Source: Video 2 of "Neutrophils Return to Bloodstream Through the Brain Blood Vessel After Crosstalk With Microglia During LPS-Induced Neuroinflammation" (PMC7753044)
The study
The authors use two-photon intravital microscopy through a cranial window over the right hemisphere of living, anaesthetised mice to watch neutrophils and microglia in the brain after systemic lipopolysaccharide (LPS), given as daily intraperitoneal injections (1.0 mg/kg) for 2 days, with imaging 6 h after injection.

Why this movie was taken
It is part of the description of neutrophils in the LPS-treated brain. The mouse is LysM-GFP/+, used to show neutrophils (green). Texas Red dextran (70 kDa), injected intravenously, marks blood vessels (red). The white line is the track of one neutrophil; it is drawn in full in both the first and last frames. Single panel. Stacks were taken in 1 µm steps over a depth of 40–50 µm. The printed clock runs from 00:00 to 50:00, read as minutes:seconds, over 51 frames, so about 1 min per frame. Scale bar 50 µm.

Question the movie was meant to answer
Where are neutrophils relative to the blood vessels in the LPS-treated brain, and how, if at all, do they move over this time?

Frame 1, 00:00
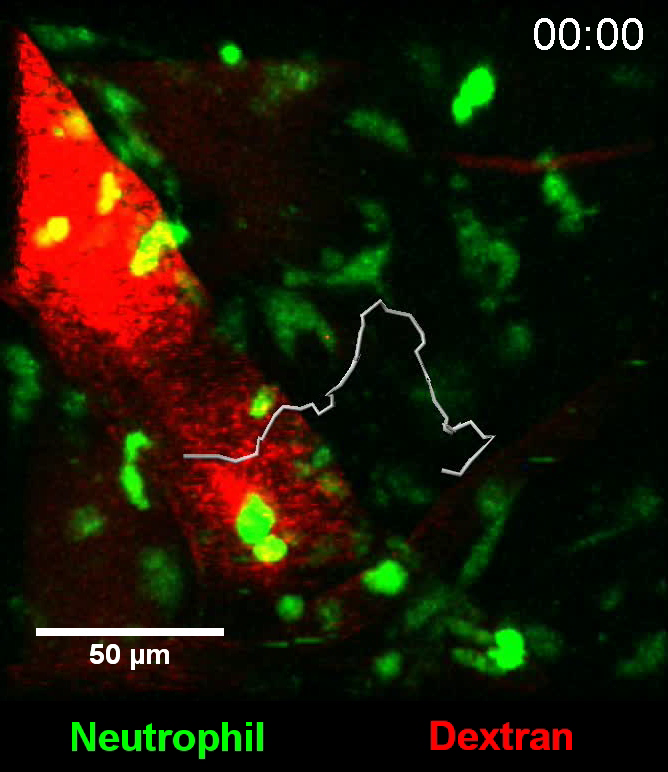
This is the surface of a living mouse brain, where blood neutrophils meet a vessel wall that normally keeps them out. In a healthy brain, tight endothelial junctions and few adhesion molecules let neutrophils pass by. In other work, intravenous LPS makes leukocytes stick to mouse cerebral venules and makes those venules leak (PMC6823551). The movie asks whether neutrophils here stay in vessels or move through the tissue, and how.

After two days of LPS, neutrophils already lie both along the vessels and apart from them. Dextran fills a wide vessel, about 40 µm across and probably a venule, and a thin capillary-sized vessel. Fainter dextran marks a third, straight vessel about 9 µm wide that passes close to one end of the drawn track. Several compact, bright LysM-GFP cells overlap the wide vessel or sit at its edge, sharp enough to be arrested or slow rather than carried by flow. Others lie clear of dextran, suggesting extravasation, although a poorly filled vessel could hide there. Overlap alone cannot separate cells inside the lumen from cells above or below it.

The dimmer, larger, irregular cells are probably monocytes or macrophages, since LysM also drives GFP in them. The drawn track links the wide vessel's area with the dextran-poor tissue next to the faint vessel, but one frame cannot show its direction.

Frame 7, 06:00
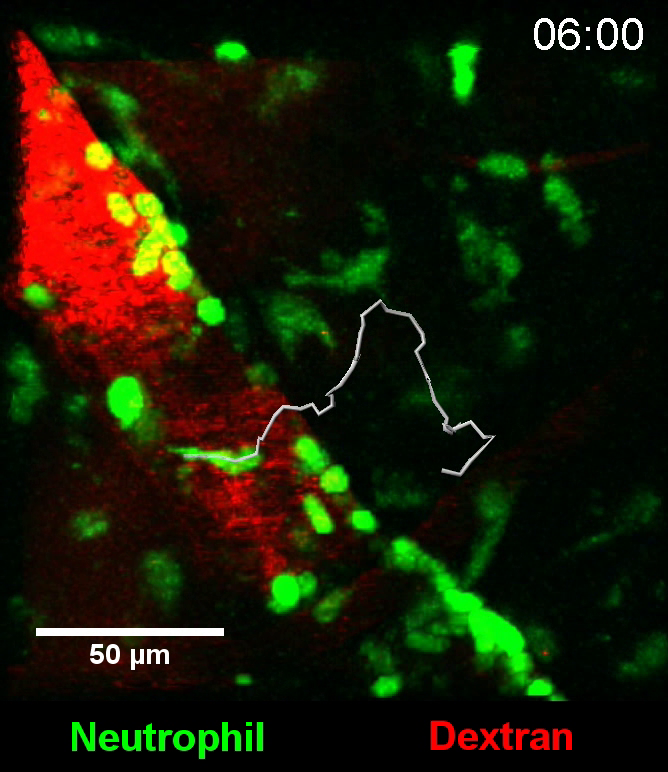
The neutrophils at this vessel are sorting into passing, arrested and crawling cells, as inflamed venular endothelium would be expected to produce. Many bright LysM-GFP cells in the wide vessel are replaced from minute to minute, so they are probably rolling or briefly tethered, while one cluster at its wall stays put throughout.

An elongated neutrophil moves from one edge onto the start of the track and stretches to about 23 µm along it. A rounder cell goes the other way: it meets the first near 04:00, reaches the edge the first cell came from, and continues along the vessel, about 45 µm in all by 06:00. Their overlap makes identities slightly uncertain, but such opposed paths suggest active crawling rather than drift with flow; in muscle venules, crawling and crossing depend on the integrin Mac-1 (PMC3603207). Neither has clearly left the vessel.

By 06:00 a chain of cells continues the vessel's edge into dextran-poor territory, probably inside a poorly filled vessel, which weakens my earlier suggestion of extravasation there. One dim cell glides about 30 µm onto the capillary, so not all dim cells are sessile macrophages.

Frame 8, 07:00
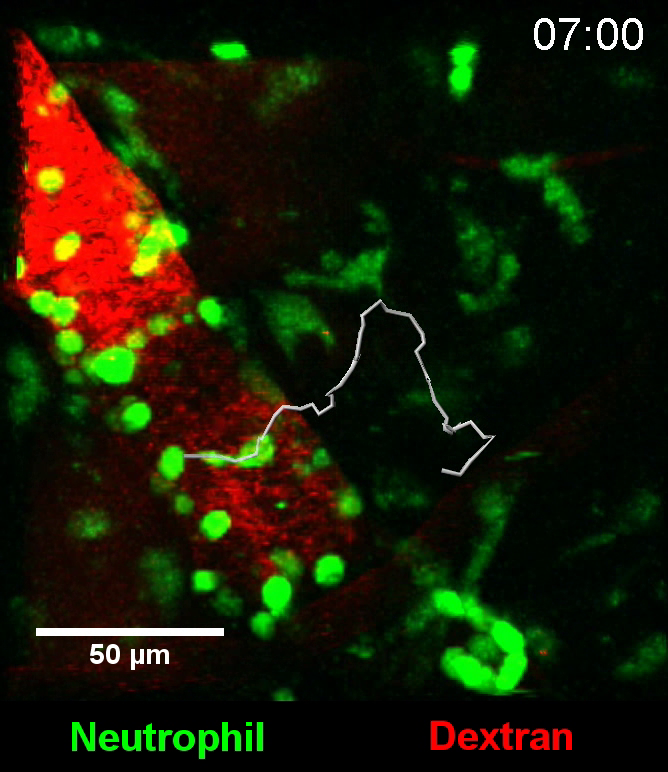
The tracked neutrophil is crawling across the wide vessel's area while many of its neighbours are carried on. Its body has gathered at the front, which has advanced about 5 µm along the track, leaving a thin tail behind. This looks like amoeboid movement, probably with actin extending the front and myosin contracting the rear. It still overlaps dextran, so it has not visibly left the vessel.

Around it, most bright cells along one edge have gone within the minute and others now line the opposite edge, so both walls probably support brief adhesion. Part of the upper wall cluster persists, as firm arrest would predict. A fast roller may be captured repeatedly during one stack, so spots can overcount cells.

The chain beyond the dextran-filled part has also given way to a curved group. Such turnover fits passage through a branching or bending vessel, but swarming remains possible. The dim cell on the capillary has glided roughly another 5–6 µm.

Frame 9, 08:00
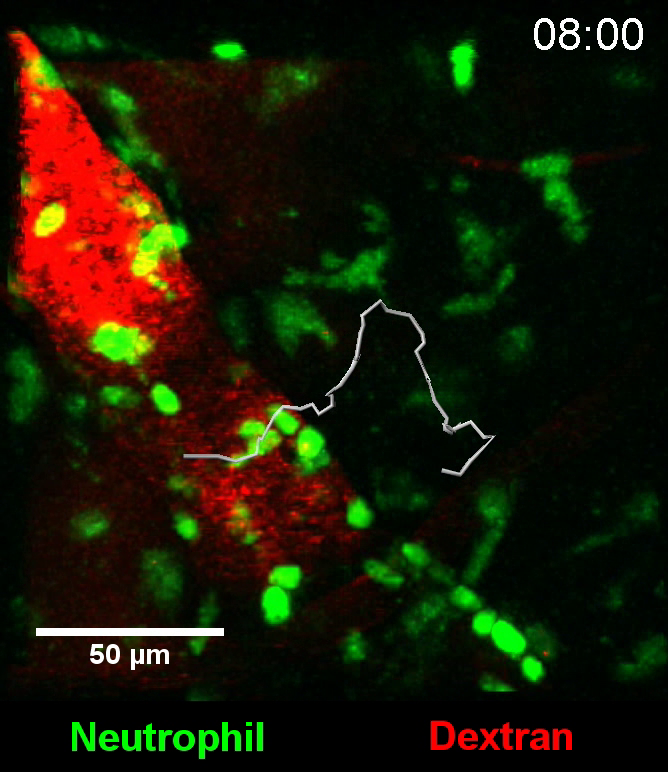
The tracked neutrophil now mainly pulls in its rear. Its thin tail has shortened by several micrometres, while the body has advanced only about 2–3 µm along the track. This fits the stepwise cycle of amoeboid crawling, in which rear adhesions release and myosin probably drives retraction. Its front looks forked, perhaps from two competing protrusions, but a second cell touching it would look the same. Two other bright cells have appeared nearby at the vessel edge, so its identity is less certain. It still overlaps dextran.

Beyond the dextran-filled part, the curved group has given way within a minute to an almost straight file of cells continuing the vessel's edge. This makes the swarming I considered less likely and favours cells moving along the wall of a poorly filled vessel.

The upper wall cluster remains firmly arrested while many neighbours turn over. The dim cell on the capillary has glided about another 4–5 µm, a steady pace more like patrolling than carriage by blood flow.

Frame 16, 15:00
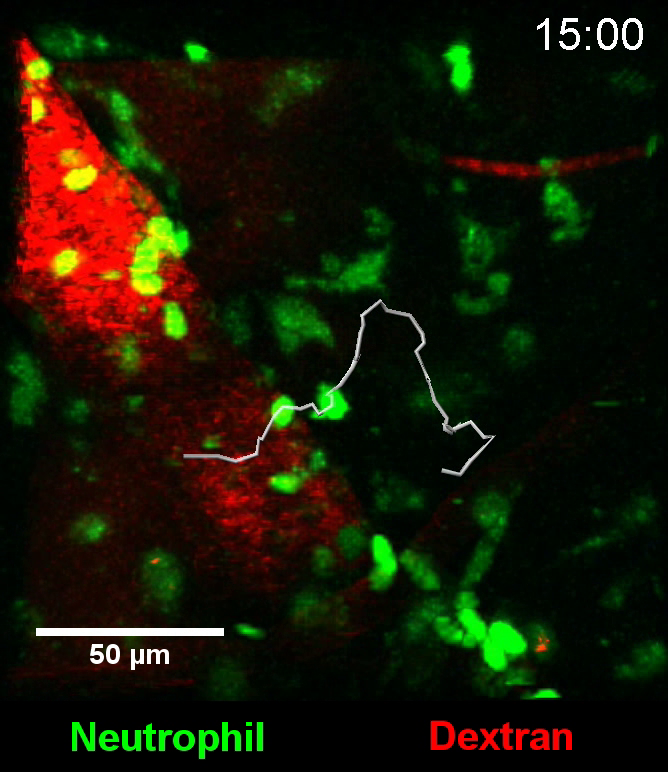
The tracked neutrophil now appears to be leaving the wide vessel. It creeps along its track to the wall by about 12:00, stretches across the edge by 13:00–14:00, then rounds up several micrometres beyond the dextran. That is about 20 µm in 7 minutes, fitting slow amoeboid crossing of the endothelium, perhaps with myosin squeezing the body through. No dextran plume follows it, as expected if junctions close tightly behind the cell. A projected stack cannot exclude that it was already outside, above or below the lumen. The round cell behind it at the wall has not clearly crossed.

The dim cell has glided about 28 µm along the capillary to its far end, and dextran there has brightened. Probably it had partly plugged the lumen, though a focus shift could contribute.

The upper wall cluster stays arrested. At the far end of the chained cells, one bright cell also holds its place while the file around it turns over, so that file was not all passing traffic.

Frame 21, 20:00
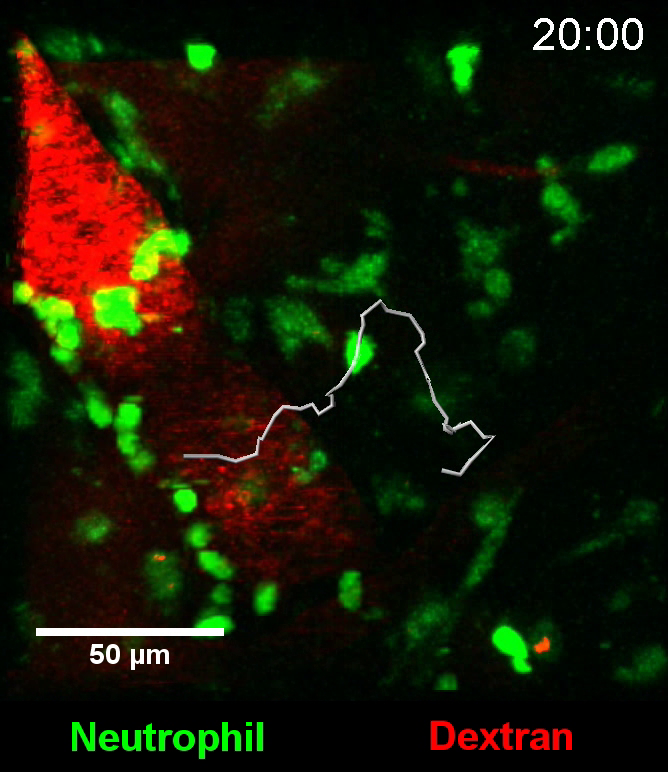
The tracked neutrophil has switched from pausing outside the vessel to crawling through dextran-poor tissue. Until about 17:00 it stays just beyond the wall with a lobed outline, probably testing competing protrusions. It then elongates and moves about 15 µm along its track in 3 minutes, roughly 5 µm/min and faster than at the wall. Such polarised movement across the vessel's direction favours amoeboid crawling in tissue, possibly chemokine-guided, over carriage by flow, though an unfilled vessel remains possible.

The round cell behind it has left the wall position and does not follow it out. A similar cell appears farther back over the vessel at 16:00.

Within the vessel, a file of cells lines the opposite edge by 20:00, again suggesting brief adhesion or rolling, perhaps of repeatedly captured cells. The upper wall cluster persists but has lost its lower members.

On the capillary, a dim cell re-enters from the far end as dextran fades, supporting transient plugging; it may be the earlier glider reversing.

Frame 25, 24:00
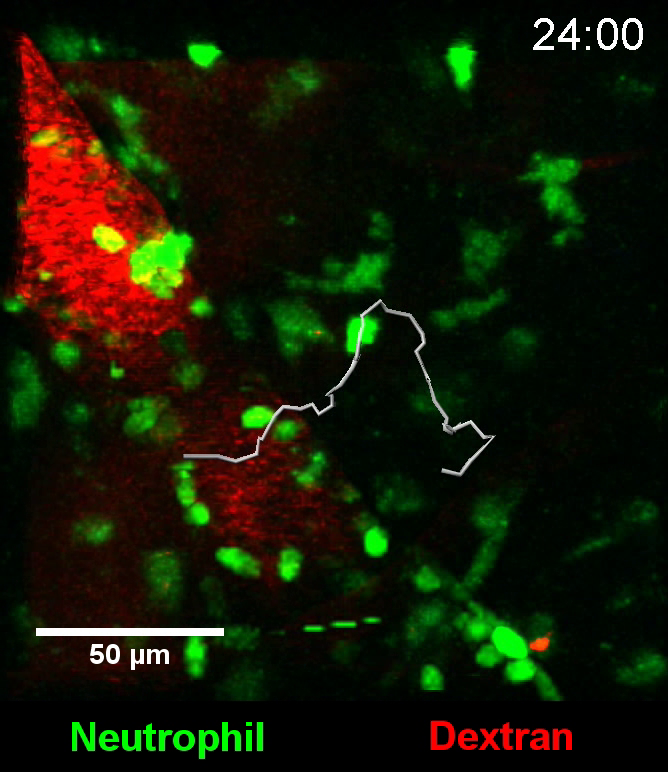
The tracked neutrophil alternates pausing with stepping in tissue, as amoeboid cells often do between reorientations. It holds its place until 23:00 while its outline becomes lobed and elongated, then advances about 6 µm along the track within a minute and rounds up. Probably it was testing protrusions before one won. Ahead of it, a dim GFP cell that had been compact draws out into an elongated shape and starts creeping toward the route, so some dim cells here are motile.

Inside the wide vessel, a large bright cell or pair of cells shifts 5–10 µm per minute toward the arrested cluster and merges with it by 23:00. This fits intraluminal crawling and recruitment, although capture by sticky neighbours is only a guess.

At the vessel's far part, bright cells nearly vanish at 21:00, then line both edges by 24:00, and newcomers gather around the stationary cell, which may partly obstruct their path. A row of short dashes lies along the narrow, faintly filled vessel, probably one cell swept by flow, so that vessel is perfused despite its weak dextran.

The dim capillary cell glides back about 15 µm; dextran fades ahead and appears faintly behind, again supporting plugging.

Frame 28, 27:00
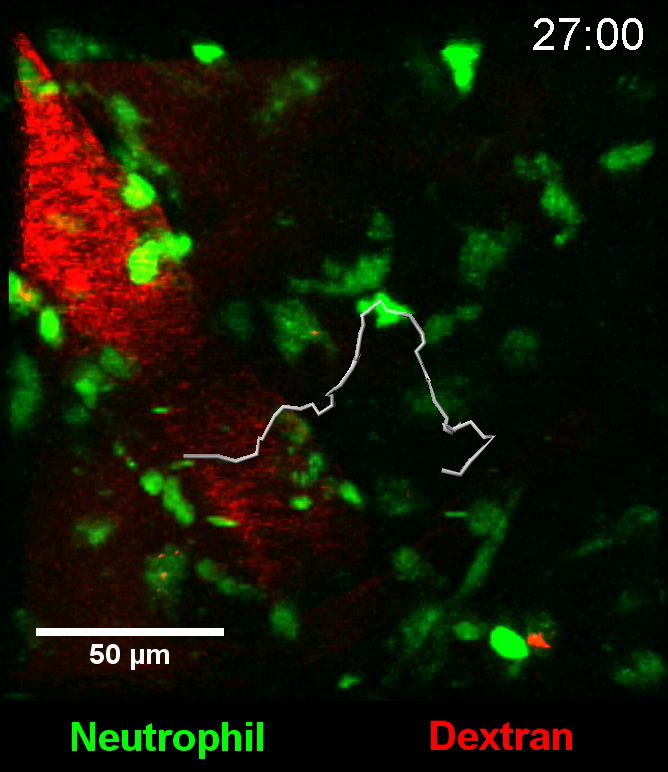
The tracked neutrophil has reached a sharp bend in its route and appears to be reorienting. It moves about 3 µm by 25:00 and another 6 µm by 26:00, then spreads into a lobed band about 15 µm across the bend, probably as a side protrusion replaces the old front. The elongated dim GFP cell has meanwhile crept several micrometres toward the same bend from the opposite side, so two motile cells are converging. Contact might steer either, but a projected stack cannot prove that they touch.

In the wide vessel, a bright cell stretches along the wall from the arrested cluster by 26:00 and lies apart by 27:00. Its gradual shift suggests that a member released and crawled, so arrest there is partly reversible.

At the vessel's far part, the newcomers around the stationary cell are largely gone by 25:00, weakening my suggestion that it obstructs the vessel. The file along the wide vessel's edge also disappears and partly re-forms.

On the capillary, a brighter elongated cell moves outward after 25:00 as dextran ahead fades, again fitting transient plugging, although dextran is declining in the wide vessel too. It may be the earlier cell reversing or a newcomer.

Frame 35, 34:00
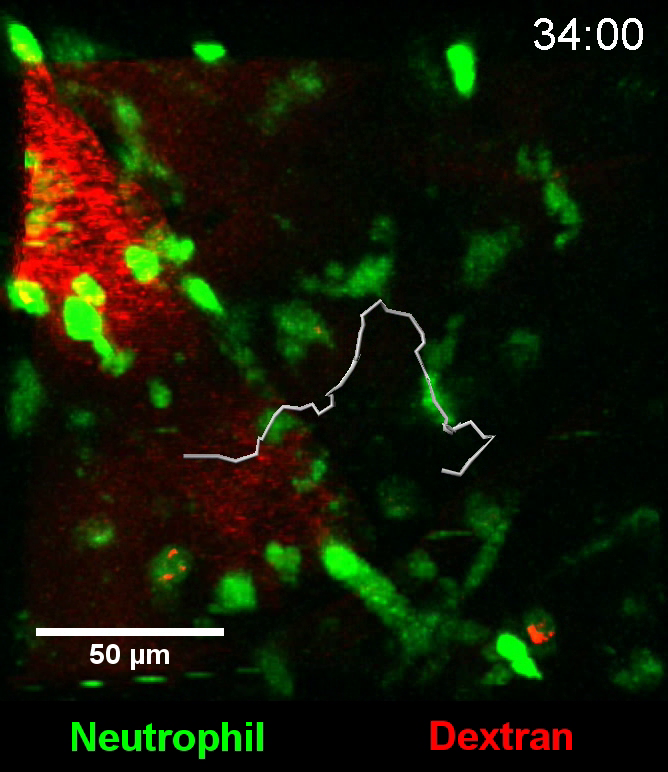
The tracked neutrophil has turned the bend and crawls on, covering about 30 µm of track in 7 minutes, faster than during its crossing. It now runs roughly parallel to the wide vessel, so it is not simply moving away from it. The dim cell meets it at the bend by about 28:00–29:00 and then trails close behind, so part of its stretched look is this follower. It dims from about 29:00, probably because it goes deeper.

Inside the wide vessel, two bright cells crawl the same way along opposite walls at about 6–7 µm/min. One, apparently released from the arrested cluster, follows its wall for about 50 µm; the other ends with a trailing tail. A burst of other cells at 32:00 has mostly gone within a minute, so crawling and brief capture coexist.

At the far part, a column about 35 µm long advances through a probable side branch toward the wide vessel by 34:00, probably several leukocytes in single file. The stationary far-end cell creeps a few micrometres, so its arrest is not absolute.

The elongated cell leaves the capillary by about 30:00, but dextran does not clearly return behind it. Dextran in the wide vessel has also fallen to roughly half its early level, so tracer loss from blood now explains the dark capillary better than plugging.

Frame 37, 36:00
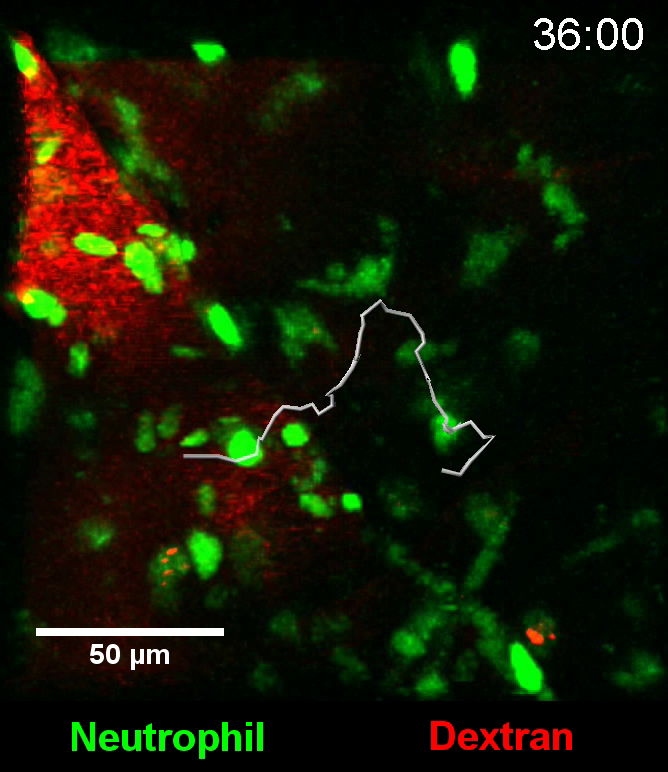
The tracked neutrophil keeps crawling at 4–5 µm/min and gathers into a compact body near the next kink in its route. The dim cell that trailed it drops back; a gap opens by 35:00, and by 36:00 that cell has turned across the route behind it. It is therefore a second motile cell, which weakens my reading of elongation and argues against the two moving as a lasting pair.

The column near the side branch clears within a minute. By 36:00 roughly eight mostly new cells are scattered over the dim part of the wide vessel, probably a brief leukocyte burst, though their source is unresolved. The branch region still holds faint GFP.

Other bright cells crawl in opposing directions: one probably shifts about 14 µm toward the arrested cluster, while another moves about 10 µm along the wall away from it. Blood flow alone would hardly do both. The stationary cell at the far end also creeps about 4 µm.

Dim cells containing dextran granules stay put, probably macrophages that took up tracer.

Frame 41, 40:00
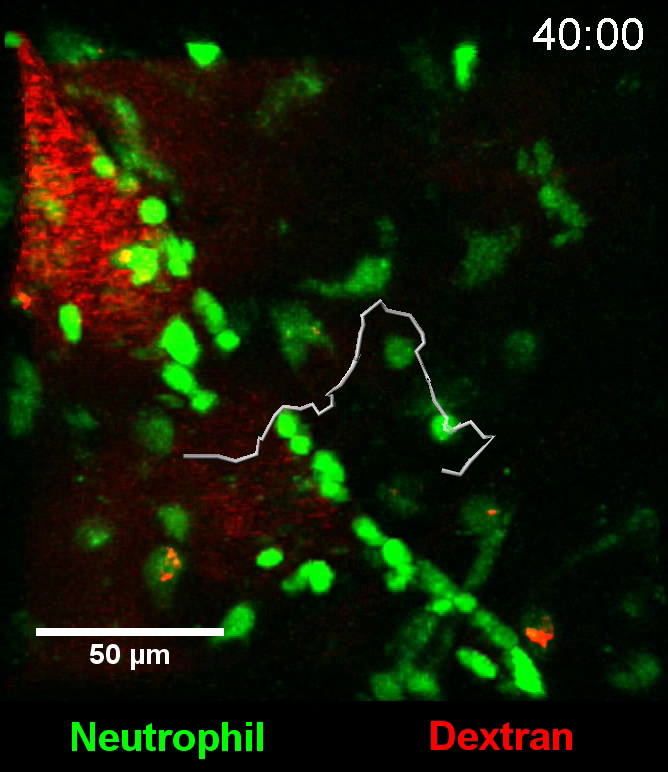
The tracked neutrophil has stopped in tissue, staying at the kink in its route for all four minutes and rounding up by 39:00. A lost leading edge followed by repolarisation would explain such a pause, and the many small turns in the drawn track there fit probing in place. The dim cell that had trailed it moves to the other side of the route and also rounds up by 40:00, confirming that it is a separate cell.

The vessel meanwhile receives leukocytes in pulses. Many crowd its dextran-poor part at 37:00, some smeared into dashes by flow; most are gone by 38:00. Between 39:00 and 40:00, a file about 90 µm long appears along one edge, reaching the stationary far-end cell. It continues the edge beside the arrested cluster, strongly supporting one perfused vessel over extravasated cells. Crawling could not assemble it so fast, so flow probably delivered cells that the wall then slowed or captured; why they come in pulses is unclear.

The arrested cluster persists, and two large cells near its far side probably crawl only a few micrometres per minute, briefly touching at 39:00.

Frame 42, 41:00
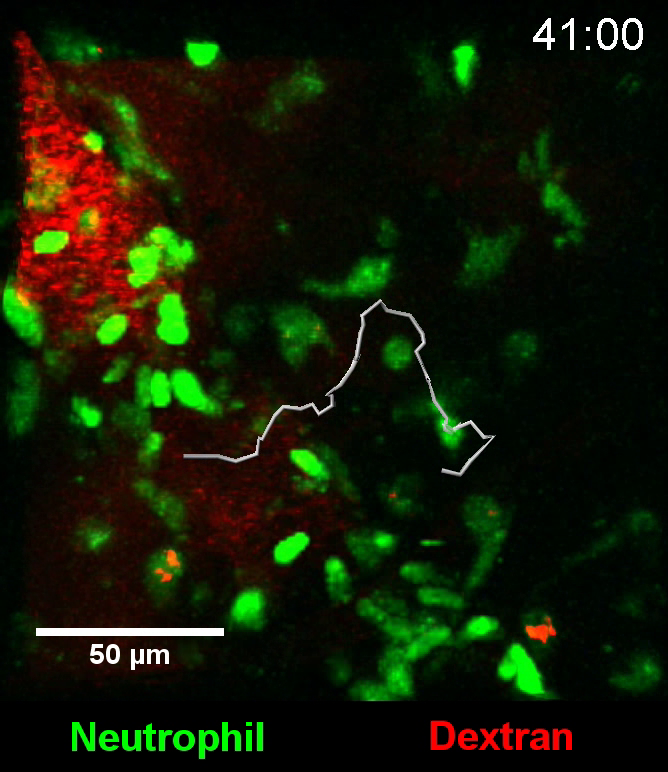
The long file along the wall proves to be a brief hold. Within a minute nearly all of its cells have left, while the far-end cell stays put with a bright neighbour now against it. Weak capture or rolling of cells delivered by flow explains this better than firm arrest. Dimmer, elongated GFP cells now crowd the side-branch region, and a short dash nearby is probably a cell caught mid-flow. Some of the file may have entered that branch, but a fresh pulse through it would look the same.

The arrested cluster's core holds, though the pair below it is gone. One large cell lies about 6 µm nearer the cluster, and another cell beyond it has a tapered shape, consistent with crawling alongside the faster traffic.

In tissue, the tracked neutrophil changes from round to elongated and shifts only about 2 µm, staying at its kink. It is probably repolarising after its pause, but has not yet clearly moved on.

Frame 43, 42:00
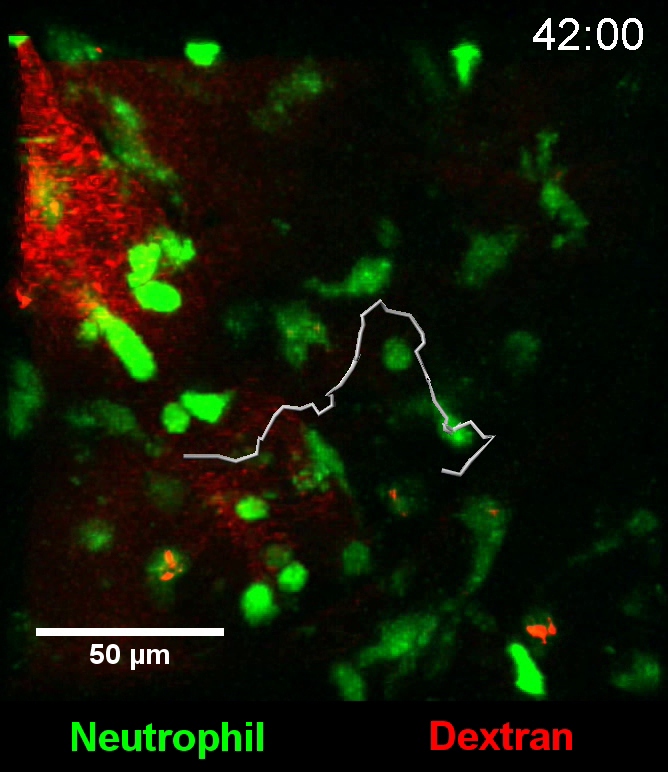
The leukocyte pulse in the side-branch region has passed. Most of the elongated GFP cells there have gone within the minute, leaving a broad dim patch, so they were in transit. The bright neighbour also leaves the far-end cell, which stays put, so contact with an arrested cell did not hold it.

In the wide vessel, several bright cells over the dextran have cleared, but the arrested cluster's core holds. The large cell approaching it probably crawls another 6–7 µm and now touches it, supporting recruitment by crawling, although contact may be brief. Nearby, a cell about 23 µm long lies obliquely, perhaps a crawler stretched by adhesion and shear, or two cells end to end. Two neighbours appear to shift roughly 5–9 µm away from the cluster, again suggesting crawling in opposing directions.

The tracked neutrophil swings its long axis to a new angle, its bright part shortens, and it shifts only about 2 µm around its kink. The elongation at 41:00 therefore did not start sustained migration, and it is probably still probing.

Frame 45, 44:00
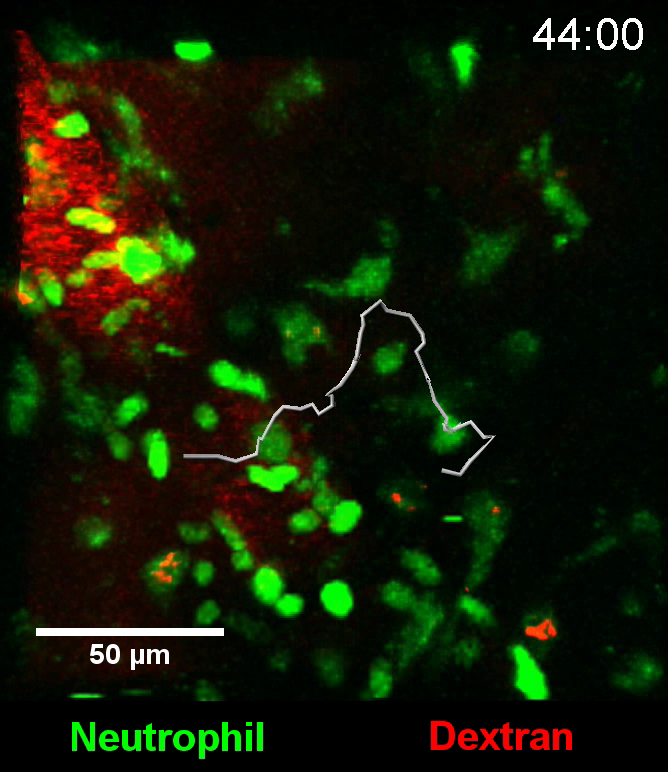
Another leukocyte pulse reaches the vessel. Between 43:00 and 44:00, well over a dozen LysM-GFP cells appear across its dextran-bright and dextran-poor parts, too quickly for crawling to bring them. Flow probably delivered them and the wall slowed them. Dim cells enter the side-branch region a minute earlier, which hints that the branch supplies them but does not prove it.

The arrested core persists. The large cell touching it fuses with its outline at 43:00 and cannot be told apart by 44:00, so lasting recruitment remains unproven. The oblique cell has left, while a bright pair nearby shifts about 6–8 µm per minute toward the vessel edge, probably crawling.

The tracked neutrophil stretches briefly along the next stretch of its track at 43:00, then gathers back at the kink, probably an abortive protrusion. Short dashes near the end of its route lie along the narrow vessel that carried faint dextran at the start and now carries almost none. Cells evidently still flow there, so lack of dextran alone cannot prove extravasation.

